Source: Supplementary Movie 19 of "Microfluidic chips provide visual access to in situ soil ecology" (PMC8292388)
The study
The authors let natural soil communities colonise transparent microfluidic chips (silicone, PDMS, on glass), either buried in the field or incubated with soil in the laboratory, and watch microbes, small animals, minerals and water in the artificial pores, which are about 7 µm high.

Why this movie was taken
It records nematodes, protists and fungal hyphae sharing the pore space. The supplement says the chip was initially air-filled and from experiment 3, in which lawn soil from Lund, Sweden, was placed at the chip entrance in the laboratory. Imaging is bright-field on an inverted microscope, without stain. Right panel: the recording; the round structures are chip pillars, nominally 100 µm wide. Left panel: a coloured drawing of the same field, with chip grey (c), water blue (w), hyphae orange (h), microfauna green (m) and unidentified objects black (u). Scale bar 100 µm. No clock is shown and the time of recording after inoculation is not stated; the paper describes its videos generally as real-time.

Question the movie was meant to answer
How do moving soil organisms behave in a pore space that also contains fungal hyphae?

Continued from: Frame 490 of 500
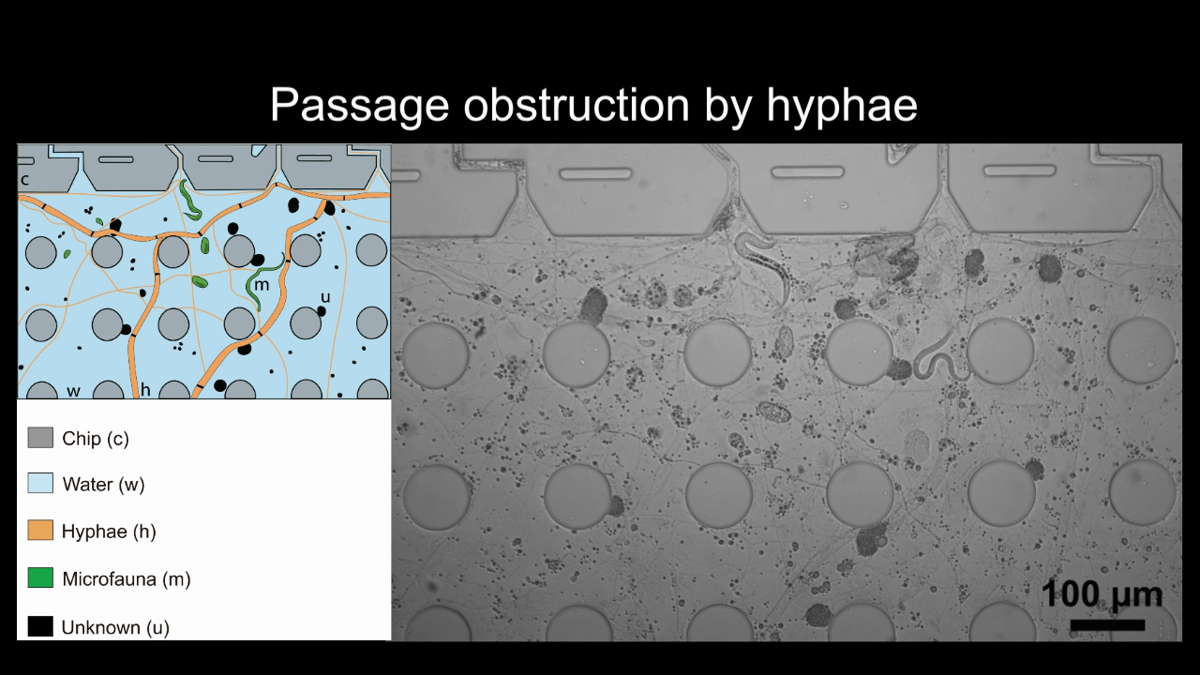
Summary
Two nematodes and two small motile protists move in shallow, water-filled pores crossed by fungal hyphae. The nematodes' longitudinal muscles, working against a pressurised body cavity and cuticle, produce bends that push on the surroundings. No clock is shown, so times are frame numbers.

The slender nematode, about 245 µm long, crawled toward the lower pillar (frames 1–63), then stalled there while still bending (63–127). It reversed with bends running tail to head (127–161), finished backing and turned its head (161–228), then crawled forward around the upper pillar (228–350). It stalled again at a dark clump, nosing into the gap beside it (350–391), reversed (391–446) and turned once more (446–490). During its productive crawling and retreats, the body fed through nearly stationary bends, so slip was low; during stalls, bending changed posture with little progress.

The larger nematode stayed at its channel mouth but probed from the start (1–63). It flicked its hooked tail open (79–86), moving loose spheres nearby; later its forebody curled inside the funnel, hooked by 274.

One protist followed the thick hypha without crossing (238–274) and left view near 350. The other, teardrop-shaped, crossed that strand three times (about 272–294, 354–375 and 450–475). The strands near the worms and the large granular ovals showed no clear movement.

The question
Partly answered. Beside fungal hyphae, the slender nematode crawled, stalled, backed out and turned, twice (63–228 and 350–490), and ended in the same gap between pillars. Its head swung freely after each retreat, so it was not entangled. This fits restricted passage and local search. However, no hypha visibly deflected, and pillars, clumps and the low ceiling could also have blocked it. Obstruction of the nematode by hyphae is therefore plausible but not demonstrated; there is no hypha-free comparison. The larger nematode probed without travelling. For protists the answer is more direct: a thick hypha was a partial barrier, which one cell followed and another passed by narrowing its body.

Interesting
1. Both clear stalls ended in reversal and reorientation (127–228, 391–490). This could be a touch-triggered escape program like that of *C. elegans*, in which head touch triggers backing and then a deep turn (PMC3614513). The sequence is clear; the trigger is uncertain, with only two events in one worm. Test: compare reversal rates in pores with hyphae, inert fibres or neither, and use touch-insensitive *C. elegans* mutants.

2. The teardrop-shaped protist pinched to a waist while crossing the thick hypha (about 450–475), after a partial attempt (430–446). The hypha may leave a gap at floor or roof that only small, deformable cells can use, making hyphal networks a size filter. I am confident of the crossings, not of the gap's position or of any filtering. Test: focus through the strand at high magnification, and compare crossing rates of cells differing in size and stiffness.

3. The larger nematode moved its forebody while its tail stayed put (about 228–490). The tail had moved freely earlier (79–86), so it was not permanently stuck; it could later have been snagged among the hyphal strands there, glued by caudal-gland secretion, as some free-living nematodes do, or the worm may simply not have been crawling. I am confident of the posture, not of an anchor. Test: identify the species, image the tail at high magnification and apply gentle flow.

